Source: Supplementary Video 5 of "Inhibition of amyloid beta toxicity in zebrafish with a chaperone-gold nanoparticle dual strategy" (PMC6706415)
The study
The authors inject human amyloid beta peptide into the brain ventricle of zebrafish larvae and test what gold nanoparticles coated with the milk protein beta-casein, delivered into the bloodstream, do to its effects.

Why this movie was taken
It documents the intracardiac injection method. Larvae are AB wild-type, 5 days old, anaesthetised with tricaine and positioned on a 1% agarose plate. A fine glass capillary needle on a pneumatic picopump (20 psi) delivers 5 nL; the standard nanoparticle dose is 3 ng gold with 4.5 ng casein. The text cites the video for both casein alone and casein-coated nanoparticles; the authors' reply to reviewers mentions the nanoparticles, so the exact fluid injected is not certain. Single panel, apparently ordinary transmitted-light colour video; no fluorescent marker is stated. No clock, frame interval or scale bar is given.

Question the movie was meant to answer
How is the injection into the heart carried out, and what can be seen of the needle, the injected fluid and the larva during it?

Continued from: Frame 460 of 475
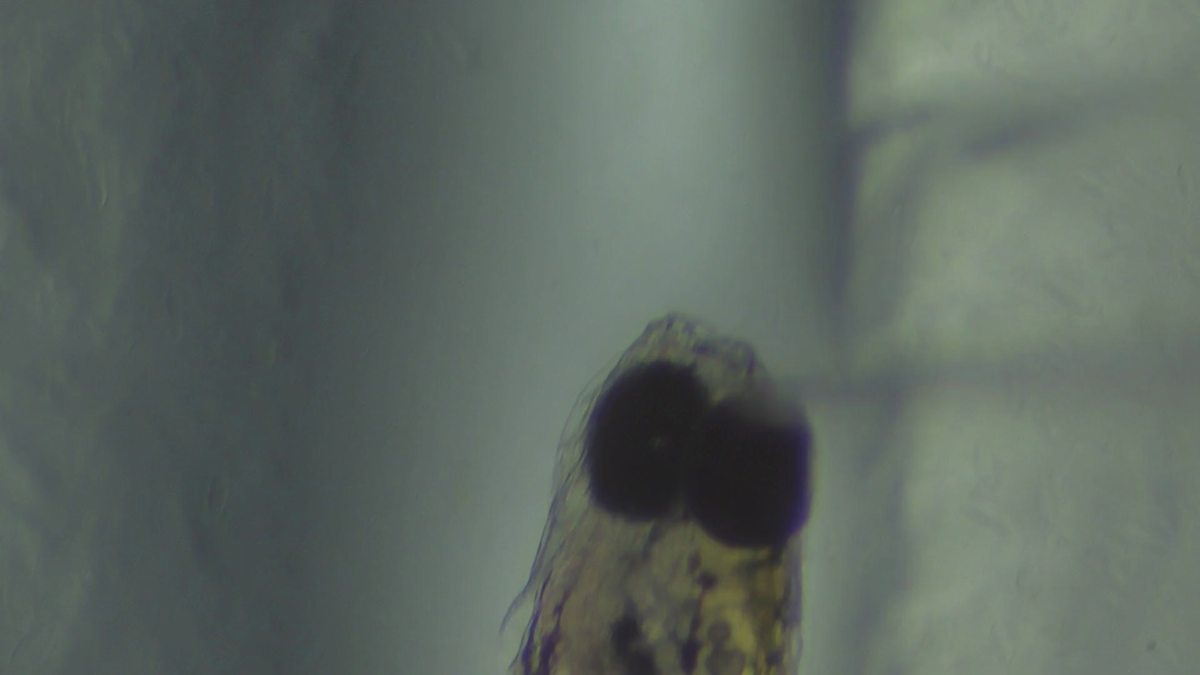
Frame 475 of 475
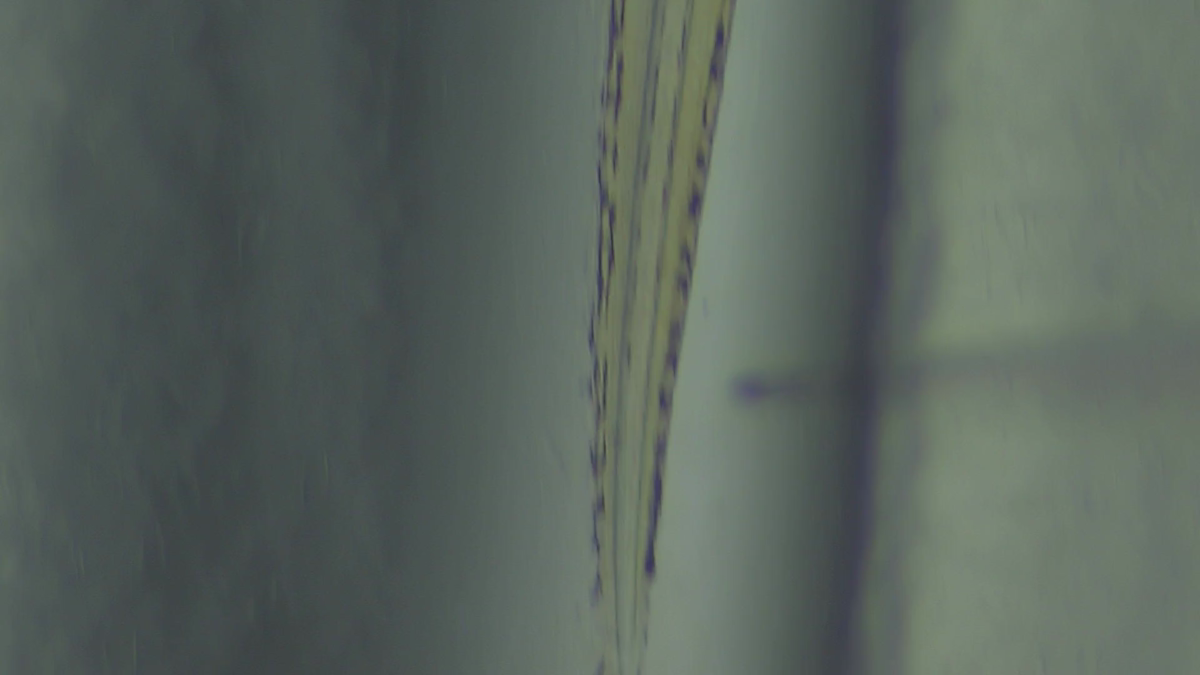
The injection cycle starts again with a third larva, so the second animal's recovery, like the first's, is never seen. The second larva is carried tailward without bending, its throat flap still evident as it departs, and its snout leaves just after frame 467. By then another tail tip has entered, and by frame 475 it leads up to a trunk facing the same way as the second larva. Its notochord is straight and its melanophore stripes are intact. It makes no tail beat despite the fast plate movement, again compatible with tricaine.

The capillary stays fixed, and its blurred end is dark and rounded even over clear medium. Refraction of a larval stripe therefore cannot explain all the darkness seen earlier; a droplet, meniscus, dark fluid or out-of-focus glass could contribute. No plume leaks from it.

The movie supports pulsed delivery near the heart in two immobile larvae, but heartbeat, bloodstream entry and survival remain unproven.

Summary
A 5-day-old zebrafish larva circulates its blood with a two-chambered heart, so fluid placed in the bloodstream should be spread by the heartbeat. The movie shows delivery near that heart in two larvae, with times known only as frame numbers.

The first larva lay intact and still (frames 1–43). The capillary reached its presumed pericardial region by frame 105, and its body wall yielded, mostly between frames 120 and 128. At frame 152 the front belly swelled within one frame and pushed the swim bladder tailward, probably as the pump fired. A second, smaller push followed at frames 163–164. The belly and throat reddened after both, and the tint stayed when the glass left the ventral tissue by about frame 177.

A second larva was near its injection position by about frame 279. The glass loaded its ventral tissue by frame 373, its belly expanded at frame 415, and a second push came at frame 429. A reddish tint again built up in belly and throat and outlasted withdrawal, which was complete by about frame 445. A third larva's tail was entering by frame 467. No larva visibly struggled, consistent with tricaine.

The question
The movie answers this partly. It shows the technique clearly: the plate carries each immobile larva beneath the capillary, which advances from the dorsal side across the body to the ventral tissue near the presumed heart. The glass deforms the body, stays seated through two abrupt pushes 11–14 frames apart, and withdraws (frames 174–177 and 438–445).

The needle shows as a blurred shaft or faint twin lines, but its depth and the moment of puncture are hidden. The fluid shows in two ways: as sudden swelling, and as a reddish tint around the liver, gut and presumed pericardial region that steps up with the pushes while trunk muscle changes little. Colloidal gold absorbs near 520 nm (PMC4987575) and looks red, so the tint points to the nanoparticle fluid rather than casein alone, though blood is not excluded. The larvae deform and partly recover. Heartbeat, bloodstream entry and survival are unresolved.

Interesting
1. The tint spread through the front belly and throat of both larvae, where the swelling was. Part of each dose may therefore enter the pericardial or body cavity instead of the vessels, making the circulating dose vary. I am confident of the tint and its timing, but unsure whether it lies in vessels or cavities. Co-injecting a large fluorescent dextran into larvae with labelled vessels and comparing the two compartments would test this.

2. Each larva apparently received two pushes. The second moved the front belly about half as far as the first in the first larva, and in the second larva it displaced the swim bladder more than the first had. The bladder may register body-cavity pressure, with posture or needle depth explaining the difference. Confidence is high for the movements and low for the cause. Logging pump triggers and imaging bladder shape during graded volumes and needle-only controls would help.

3. Both larvae showed a thin flap at the throat edge after the needle pressed on them. In the second, its rounded rim was visible before any fluid entered, and a broad membrane, probably the pectoral fin, already lay at this level. The flap may therefore be a gill-cover or fin membrane tilted into view by rolling rather than torn skin. I am fairly sure fluid did not raise it, but unsure what it is. An epidermal reporter, with a neutrophil reporter to reveal wounding and needle-only controls, would decide.

